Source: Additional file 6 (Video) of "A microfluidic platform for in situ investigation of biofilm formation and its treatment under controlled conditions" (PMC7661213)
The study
The authors build a microfluidic flow cell in which Escherichia coli DH5α attach to a glass floor under laminar flow, and use it to follow adhesion, biofilm growth and antibiotic treatment by microscopy at single-cell resolution.

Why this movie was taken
It demonstrates the platform for testing an antibiotic on attached bacteria. According to the methods, the bacteria had first been incubated in the flow cell for 66 h with M9 minimal medium at room temperature. Colistin (2 µg/ml) and propidium iodide (PI, 2 µM) in PBS were then injected through one of the outer inlet channels. Single panel: bright-field image (grey) overlaid with the PI signal (orange). PI enters cells whose membrane is compromised and fluoresces when bound to DNA; the authors use it as a dead-cell marker. Images were taken every 30 s; the printed clock runs from 00 to 85 min. Scale bar 50 µm.

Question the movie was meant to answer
Does the PI signal of the attached bacteria change during exposure to colistin, and if so when and in which cells?

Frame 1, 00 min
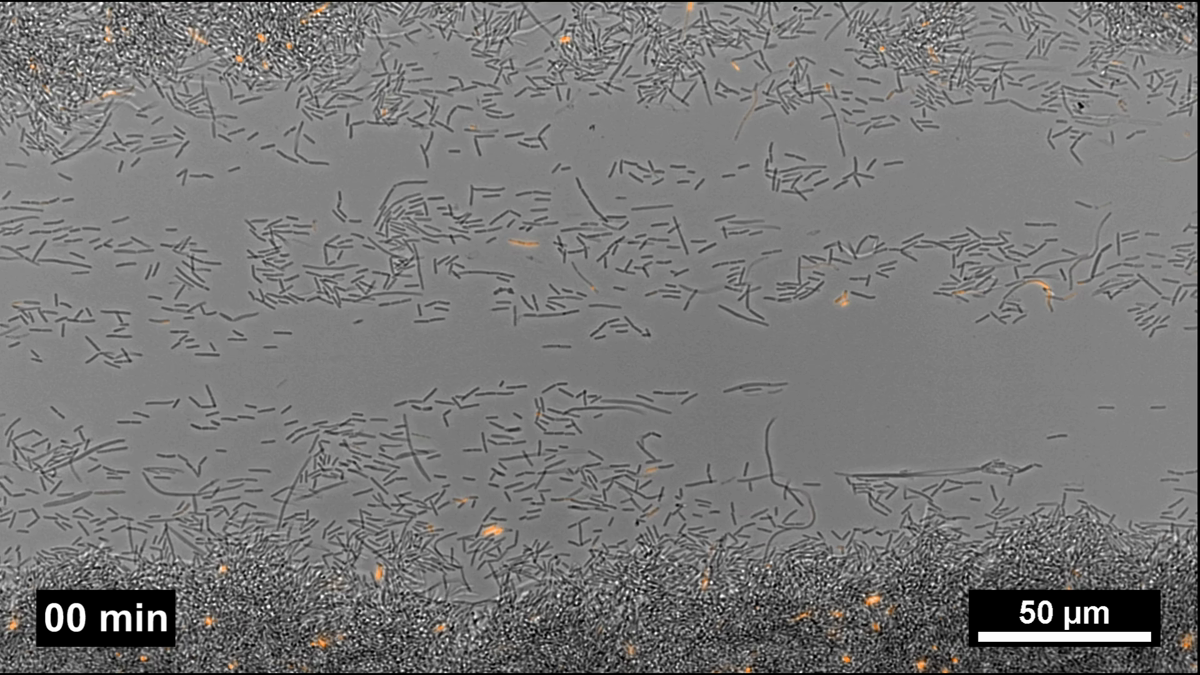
These are Escherichia coli DH5α that have settled on glass and grown for 66 h into a patchy biofilm. Two crowded communities, probably several cells deep, flank a sparser zone where rods lie flat as single cells and small groups, many probably daughters that stayed beside their mothers. A few long filaments show cells that kept elongating without completing division.

Each cell is enclosed by an outer membrane, a thin peptidoglycan wall and an inner membrane. Magnesium and calcium bridge the lipopolysaccharides of the outer membrane. From other work, cationic colistin binds lipid A, displaces these ions, and goes on to damage the inner membrane. That second breach matters here, because PI must cross both membranes to reach DNA. The experiment asks when that barrier fails, and whether isolated and crowded cells fail alike.

For now the barrier holds in nearly all cells: most rods, sparse or packed, exclude PI. Scattered single cells and small clumps in both zones are labelled, as are a few filaments, some faintly. These cells probably lost integrity during the long culture, and their signal suggests that PI has already reached the field. Because colistin arrives with it, a very early drug effect cannot be excluded. Unlabelled cells have intact membranes, but are not thereby proven to be growing.

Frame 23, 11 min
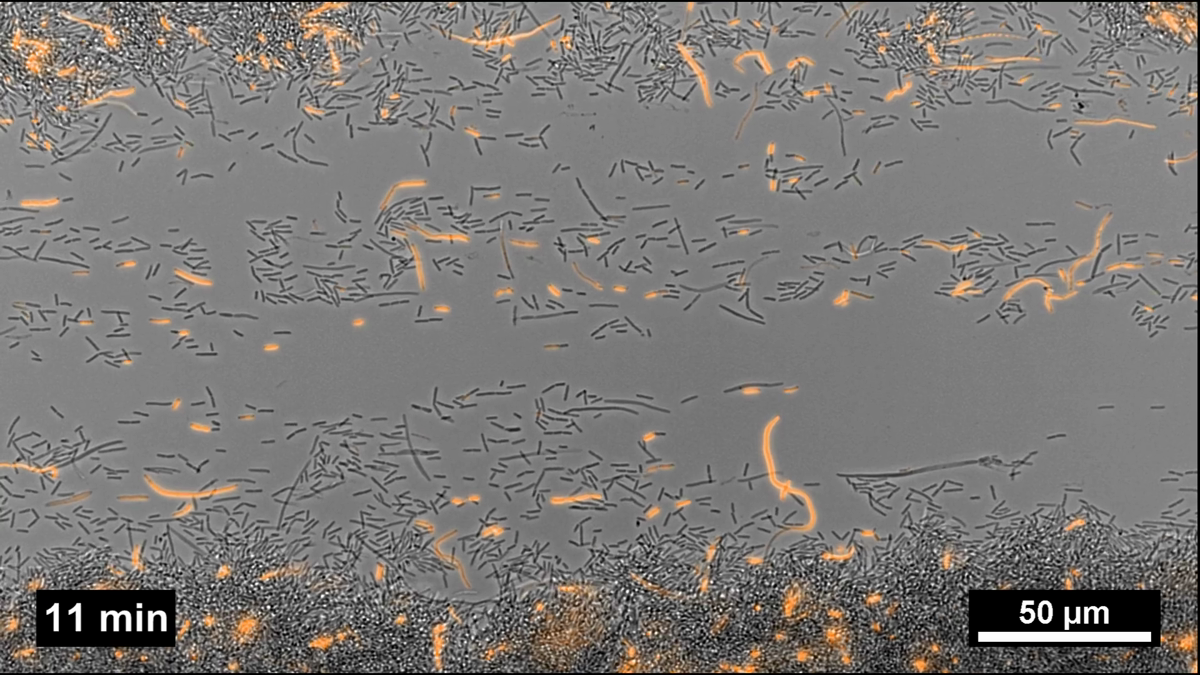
The inner-membrane barrier is now failing in a minority of cells, filaments conspicuously among them. The long filament beside the lower community excludes PI along most of its length at 2 min, yet its free stretch, about 15 µm, turns bright within a minute at about 3 min. The signal then creeps onward through the bend toward the community, arriving ever later until about 9 min. That graded, slowing spread fits PI diffusing through one continuous cytoplasm and being held up as it binds DNA, rather than sealed compartments opening one after another, although damage could also travel along the membrane.

New signals keep appearing in both communities at a similar pace to 11 min, while additions in the middle of the sparse zone slow after about 5 min. Labelled cells stay labelled.

Most short rods still exclude PI, even beside labelled neighbours, so local drug supply alone is unlikely to explain who fails. Filaments may have weaker envelopes, or simply more surface where a breach can occur, but some remain unlabelled. Both crowded communities gain PI-positive cells, including blurred patches probably from cells out of focus, so crowding does not fully protect.

Colistin damage is the likely cause, but some early brightening, especially in cells faintly labelled at the start, could be PI loading into cells already compromised.

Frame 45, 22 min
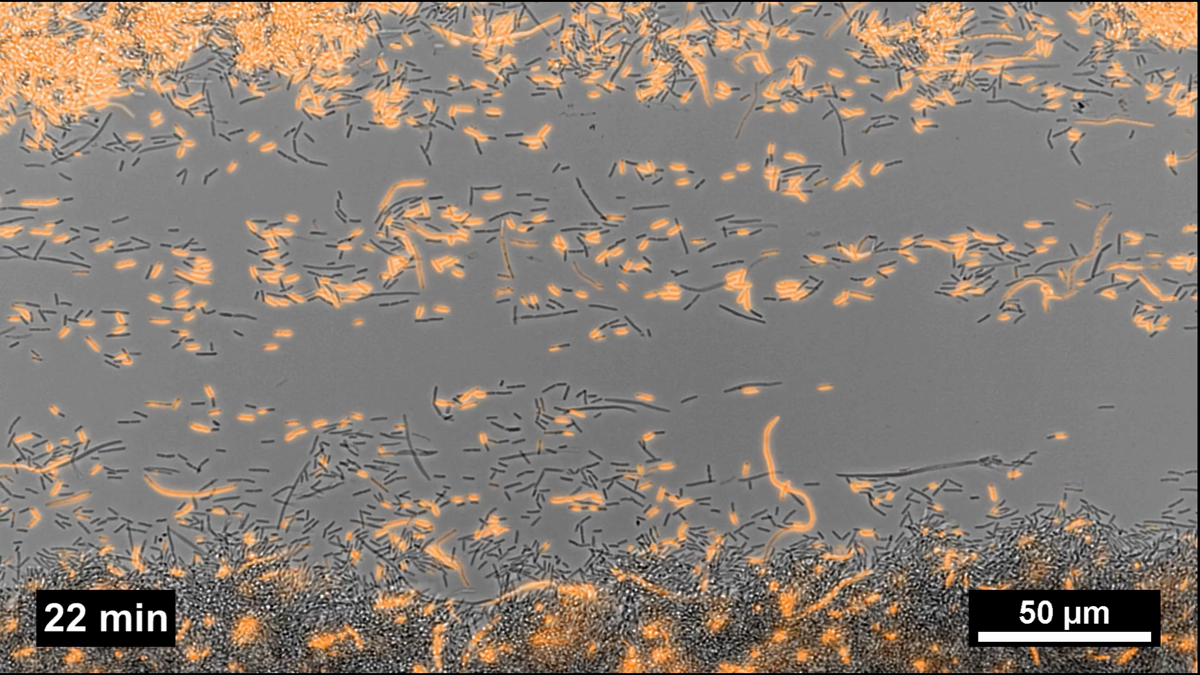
Colistin damage now breaks the inner-membrane barrier in large numbers of ordinary short rods, not just the early minority. PI-positive rods accumulate fastest from about 13 to 18 min. A typical rod brightens over roughly 4 min, as expected when a failing barrier admits PI progressively onto DNA. Some side-by-side rods turn positive almost together, perhaps siblings in similar states, while close neighbours still exclude PI.

The two sides of the field now diverge. The upper community is about half labelled by 17 to 18 min and nearly continuous at its densest parts by 20 to 22 min. Exposed rods in the middle of the sparse zone fail on the same schedule, over a third of them by 22 min, whereas the lower community and the sparse cells bordering it lag together. Position in the channel therefore predicts timing better than crowding does. A cross-channel drug gradient, plausible with side-inlet laminar flow, could explain this regional difference, as could different growth states, but it does not separate neighbours. Several filaments still exclude PI, so length does not guarantee early failure.

One PI-positive rod in the sparse zone slips about 10 µm along the channel in two hops, near 12 and 17 min, so a compromised cell can lose its grip on the glass and regain it.

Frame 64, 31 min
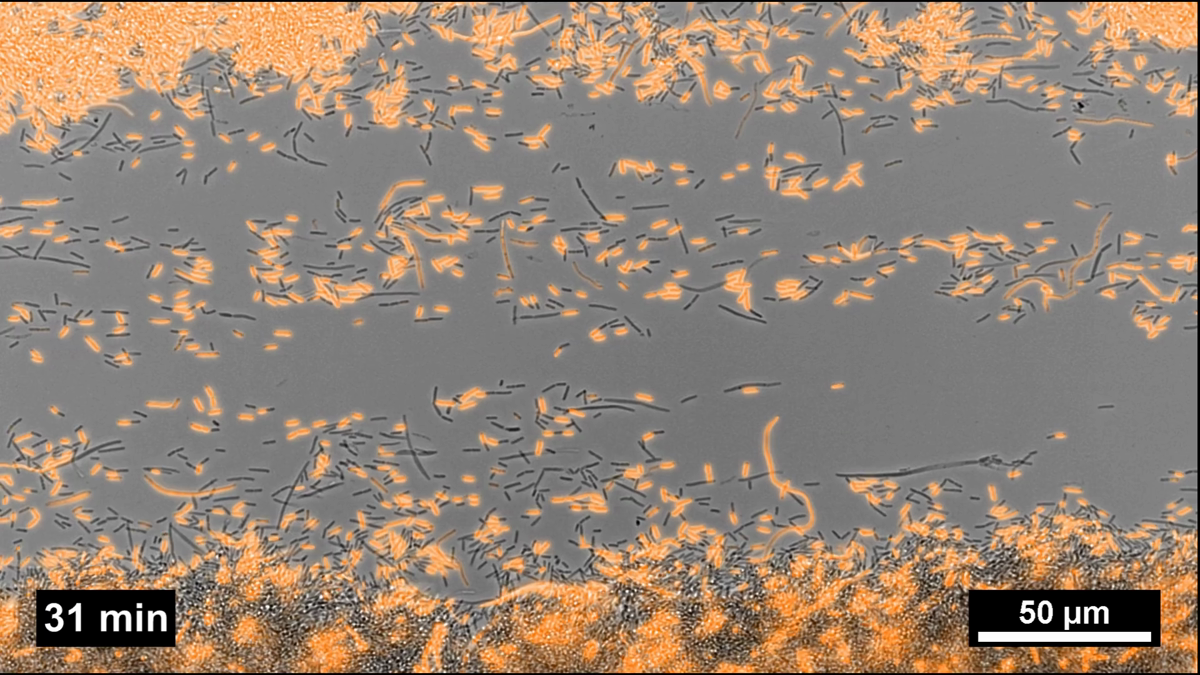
The lower community, mostly intact at 22 min, now loses its inner-membrane barrier on a large scale. Its losses accelerate after about 22 min and are still steep at 31 min, in margin and interior alike, though many packed cells still exclude PI and haze from overlapping layers blurs the order. The upper community is nearly uniformly labelled. What looked like survival in the lower community was therefore largely delay.

Sparse rods beside the lower community fail with it: among sampled rods there, PI-positive cells rise from roughly a tenth at 22 min to about two fifths at 31 min. Rods in the middle of the sparse zone change little, because those that were going to fail early did so along with the upper community. Sparse and dense cells on the same side thus share a schedule, with the lower side about 10 min later, which fits a sustained cross-channel colistin gradient or drug captured by cells on the way. Slow dye delivery is unlikely, since some lower-side cells bound PI within the first minutes.

Supply cannot explain the intact rods that lie beside labelled ones, nor the long bundle that stays unlabelled. These are probably a more tolerant subpopulation, differing in growth state or lipid A charge. In starved stationary-phase *E. coli*, the related polymyxin B does not kill without a carbon source (PMC12578643), so low energy could protect them, but the movie does not measure activity.

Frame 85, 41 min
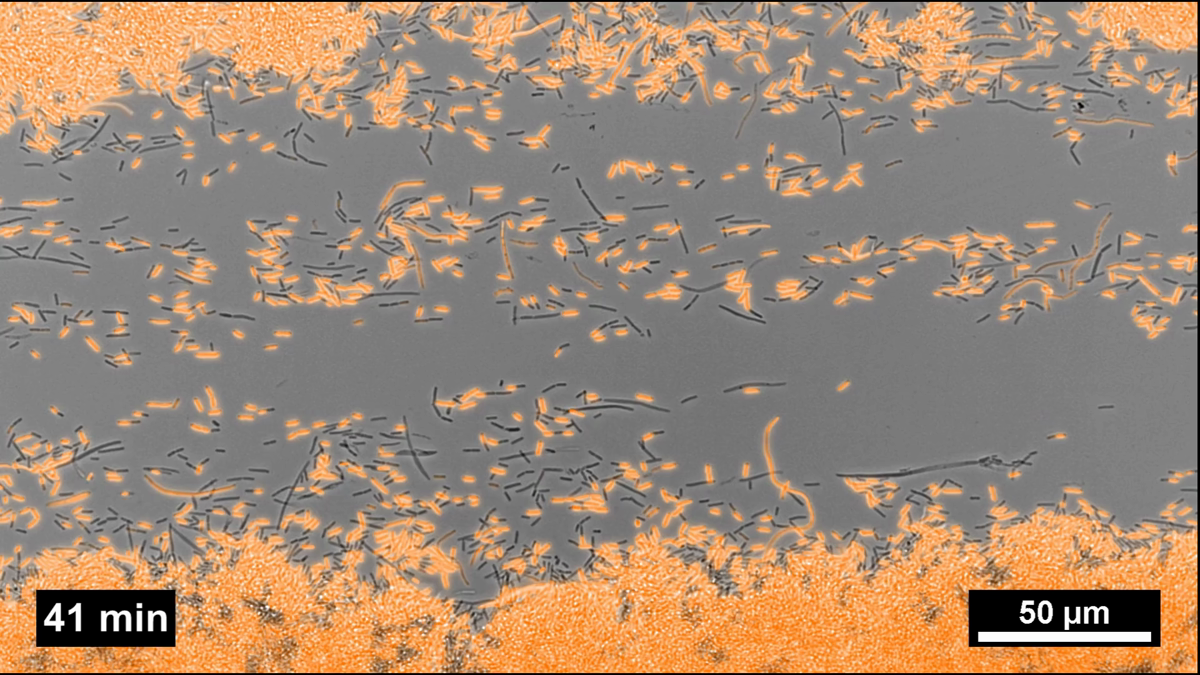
The lower community now completes its delayed collapse: most of its remaining cells lose the inner-membrane barrier and bind PI. The spread stays steep until about 36 min and then slows as intact cells run out. It runs unevenly along the channel: one end of the community brightens a minute or two behind the rest and still holds pockets of PI-excluding cells at 41 min. Overlapping signal may hide other intact cells.

The deeper interior is not the last to fail. By 41 min the interior is almost wholly labelled, while the outermost few micrometres, where the community thins into separate rods, keep the most unlabelled cells. This is the opposite of what is expected if outer cells simply shielded inner ones by binding colistin to their lipid A. Gradual damage in cells of differing state fits better, although light from stacked cells makes the interior look more complete than it may be.

Sparse rods continue to turn PI-positive slowly, somewhat more beside the lower community than in the middle, and the long bundle stays unlabelled. Being exposed yet intact, the remaining cells strengthen the case for cell-state tolerance. The isolated PI-positive rod swivels and shifts less than 3 µm at about 32 min, then holds its place to 41 min, so membrane failure need not release a cell into the flow.

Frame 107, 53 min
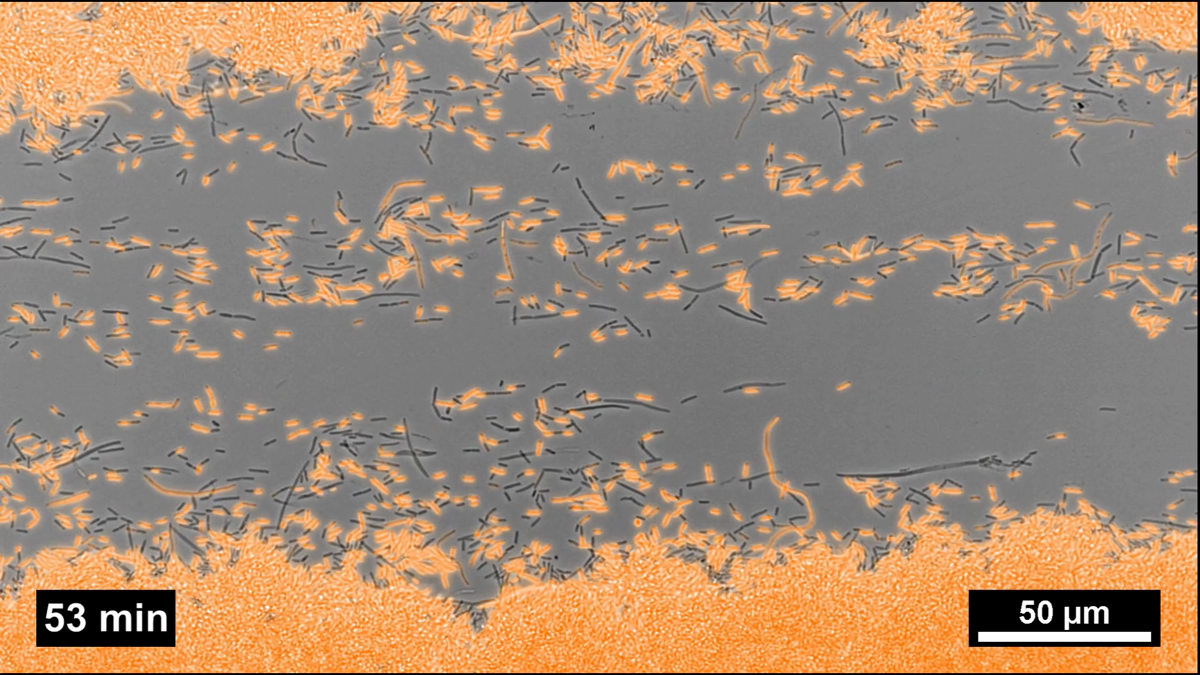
The lower community has now lost nearly all its remaining inner-membrane barriers. Its last interior pockets of PI-excluding cells shrink steadily and are almost gone by about 48 to 49 min. The cells that still exclude PI lie at its margin, as a small group in a notch and as scattered rods where the community thins out. The interior pockets were delayed rather than lastingly protected, although overlapping signal could still hide intact cells there.

After that, membrane failure nearly stops. Among the sparse cells only a few rods turn PI-positive, while the long bundle and many single rods still exclude PI beside labelled neighbours. A fast collapse followed by a plateau suggests a susceptible majority and a tolerant minority, rather than one population failing at random at a constant rate. Lipid A modification, low energy or an active stress response could explain such tolerance. Falling free colistin, bound by dead cells, could also contribute, as reported for another cationic peptide, LL-37, taken up by dying *E. coli* (PMC6298785), though continued flow should replenish it. The survivors may have damaged outer membranes, which PI exclusion cannot reveal. Nearly all labelled cells remain in place.

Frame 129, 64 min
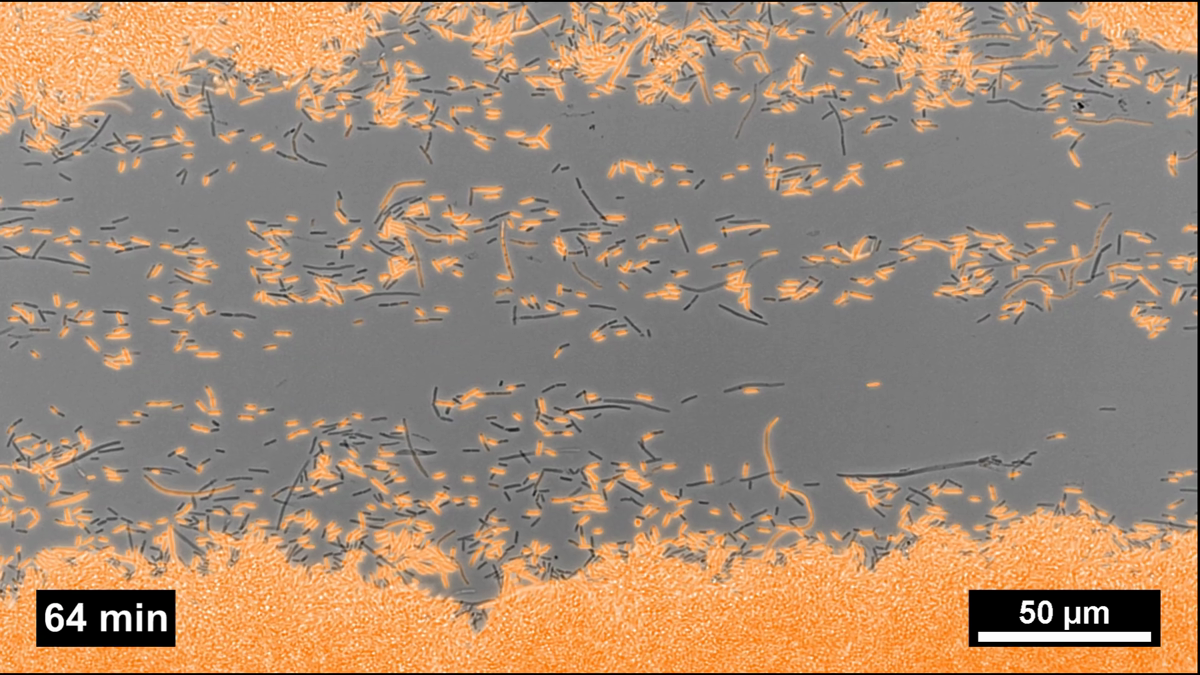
The population has reached a near-plateau, with the remaining intact cells crossing the inner-membrane threshold only one at a time. Scattered short rods turn PI-positive in the sparse zone, and one filament in the fan at the lower community's margin, already faint at 53 min, fills gradually toward its tip by about 60 min while its immediate neighbour still excludes PI. The long bundle, many single rods and the group in the notch stay unlabelled, so the tolerant minority persists with slow losses. These survivors show no obvious elongation or division, as expected in nutrient-free PBS, so intact may simply mean dormant or damaged below PI's detection.

Several filaments labelled early are dimming. The long one beside the lower community has lost about a third of its PI signal since 11 min, whereas short rods that filled from 11 to 25 min have lost only about a tenth since 22 min. Bleaching alone is therefore less likely than loss of DNA from breached cells; a declining PI signal in colistin-treated *E. coli* has been attributed to nucleases (PMC8096433). Their membranes need not have resealed.

The isolated PI-positive rod, held since about 32 min, slides about 9 µm along the channel at about 63 min and catches again, the third stage of a journey in one direction, presumably downstream. Attachment can thus loosen after membrane failure, although nearly all other labelled cells stay put.

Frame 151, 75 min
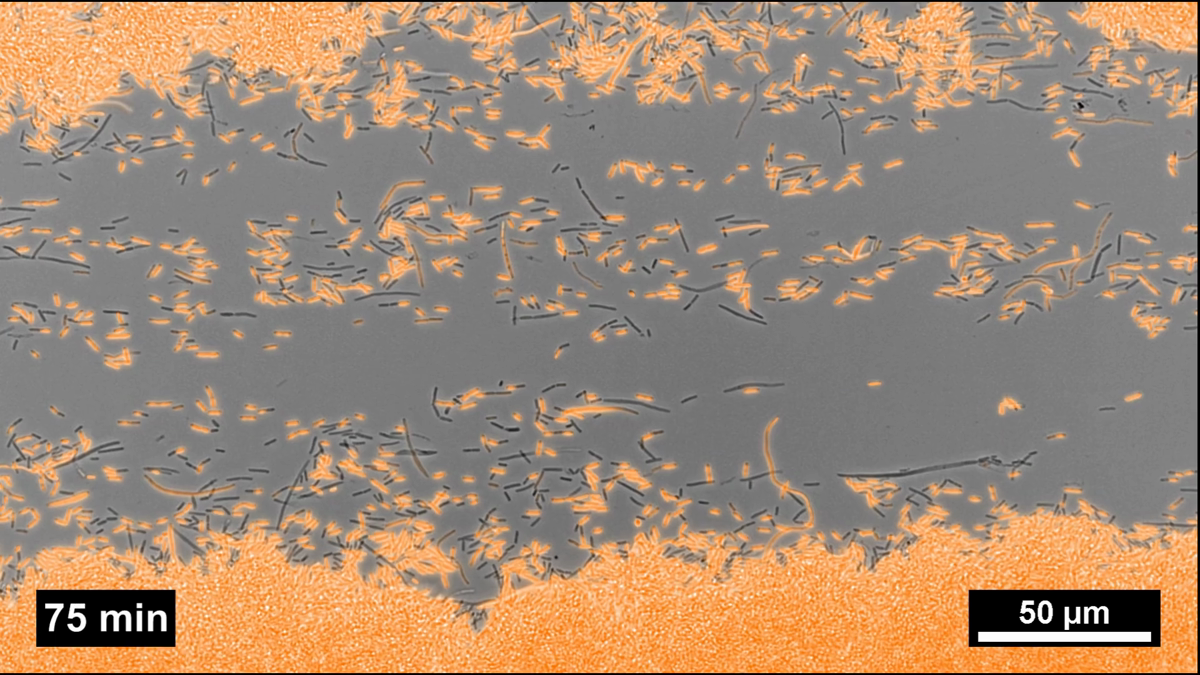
The tolerant minority keeps losing inner-membrane barriers only sporadically. The clearest failure is in a filament of about 25 µm in the sparse zone above the lower community. At about 68 min its anchored end turns pale and its free end shifts about 2 µm along the channel, probably because the cell is losing contents and stiffness. PI then enters from the anchored end, fills nearly half the filament within about a minute, and advances ever more slowly, at about 1 µm per minute, leaving only the far tip largely dark at 75 min. The boundary is graded and keeps moving, so this is one continuous cytoplasm filling from a breach near one end, with DNA along the way probably binding PI and slowing it, rather than a sealed compartment beside an intact one.

A few short rods also become labelled, but the long bundle, the notch group and many exposed single rods remain intact. Another 11 min of exposure has therefore not brought a second collapse, which favours lasting differences in cell state over simple delay.

At about 73 min, a small PI-positive clump and a separate PI-positive rod appear together on previously bare glass. They probably detached elsewhere and were carried in already compromised, so not every new signal is a local membrane failure. Both hold their positions to 75 min.

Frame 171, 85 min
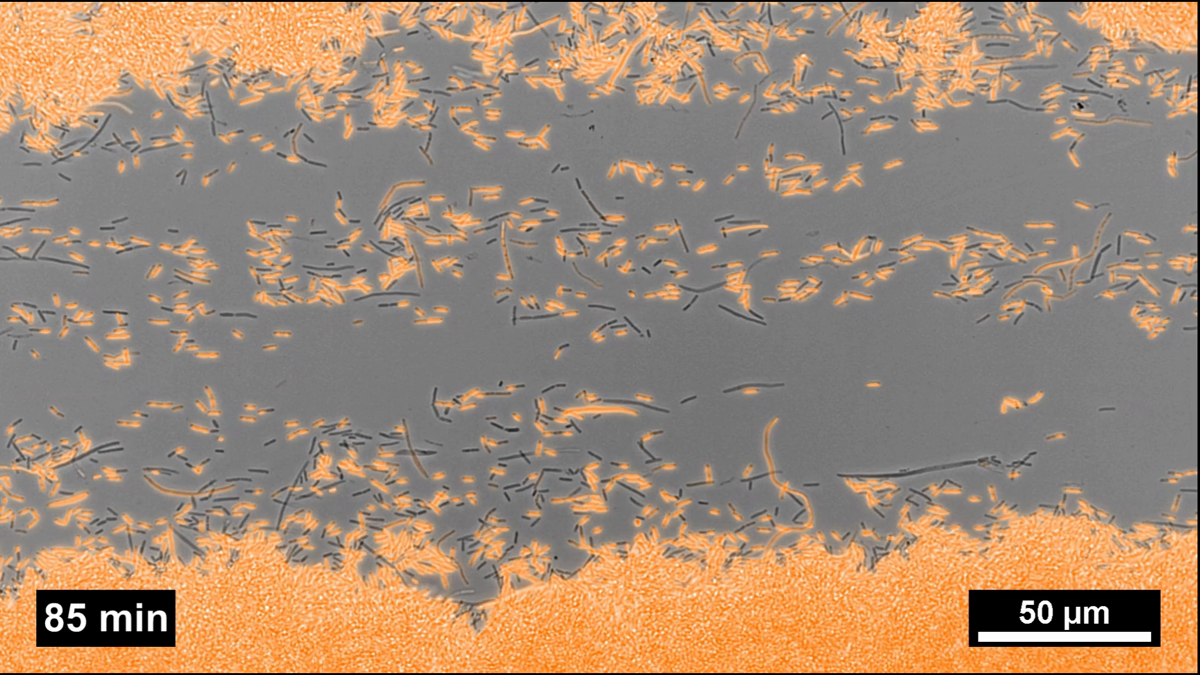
The population ends on its plateau: nearly every rod and filament that excluded PI at 75 min still does so at 85 min, including the long bundle and the notch group. At most a few short sparse-zone rods turn PI-positive, so the tolerant minority persists without a new wave of failure. The filament that was filling from one end at 75 min completes the process: PI reaches its far tip at about 78 min and the whole length is bright by 85 min, which confirms a continuous cytoplasm.

The newly arrived compromised cells behave differently. The separate PI-positive rod holds until 78 min and is gone half a minute later, at the same moment that the clump, which stays, gains one rod-sized cell at its edge. The clump may have captured that rod or another drifting dead cell, or a cell already tethered to it may have swung down; the rod's route was not seen, and reaching the clump would have meant moving against the direction in which the other loose rod travelled.

Across the movie, scattered cells failed first, then the upper community with the rods in the middle, then the lower community with the sparse rods beside it, while many exposed single cells stayed intact. A regional difference in drug exposure probably sets the timing, and cell state who survives. Only regrowth in fresh medium would show whether the PI-excluding cells are alive, and an untreated control would isolate colistin's contribution.

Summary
*E. coli* keeps PI out with its inner membrane. Colistin is known to bind lipid A, displace the ions that bridge it, and then damage that membrane, letting PI reach DNA (PMC8096433). At 0 min, nearly all cells in two crowded communities and the sparse zone between them excluded PI. By 11 min a minority had failed, including several filaments. Ordinary rods followed, fastest from about 13 to 18 min, in the upper community and among the exposed rods in the middle alike; the densest upper parts were almost continuously labelled by 20 to 22 min. The lower community and the sparse rods beside it lagged by about 10 min, failing mostly from 22 to 38 min, with the last interior pockets almost gone by 49 min. Thereafter failures were sporadic. Many sparse rods, the long filament bundle and a small group in the notch still excluded PI at 85 min. Regional drug exposure probably sets when cells fail, and cell state which ones survive.

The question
Yes: PI-positive cells rise from scattered individuals at 0 min to most of the population. At 22 min the upper community is heavily labelled while the lower is mostly intact; by 41 min the lower is mostly labelled; from 64 to 85 min little changes. The crowded communities lose integrity almost completely, whereas exposed single rods form an intermingled mixture, with roughly six in ten of those sampled labelled by the end. The movie answers when and where PI signal appears clearly, although overlapping layers could hide intact cells in the communities. It answers only partly whether colistin causes this and which cells die: there is no untreated control, PI arrived with the drug, and PI exclusion does not prove viability. Nor does PI labelling always prove death, because extracellular DNA stained adherent *E. coli* that were still viable in another study (PMC6482146).

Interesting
First, sparse and dense cells on the same side fail on the same schedule, but dense regions fail more completely, the reverse of simple biofilm protection. Timing by region is clear; its cause is not. A sustained drug gradient from the side inlet, or colistin captured by cells, could delay the lower side. Starvation alone does not readily explain the completeness, because stationary *E. coli* without a carbon source resisted killing by polymyxin B (PMC12578643). Labelled colistin, a reversed inlet and an ATP reporter would separate drug access from cell state.

Second, a minority stays intact beside labelled neighbours through the plateau. This could be tolerance, stable resistance, or damage below PI's threshold. I am confident of the persistence, not of viability. Regrowth in fresh medium, then re-exposure of the progeny and lipid A analysis, would distinguish these.

Third, PI can sweep along a filament as a slowing, graded front: in one beside the lower community from about 3 to 9 min, and in another from about 69 min until its tip filled after 78 min. This points to a local breach feeding one continuous cytoplasm whose DNA binds the dye, not to sealed compartments. I am confident of the front, less so of why it slows. A membrane dye and photobleaching of cytoplasmic GFP would test continuity, and a higher PI concentration should speed the front if binding slows it.

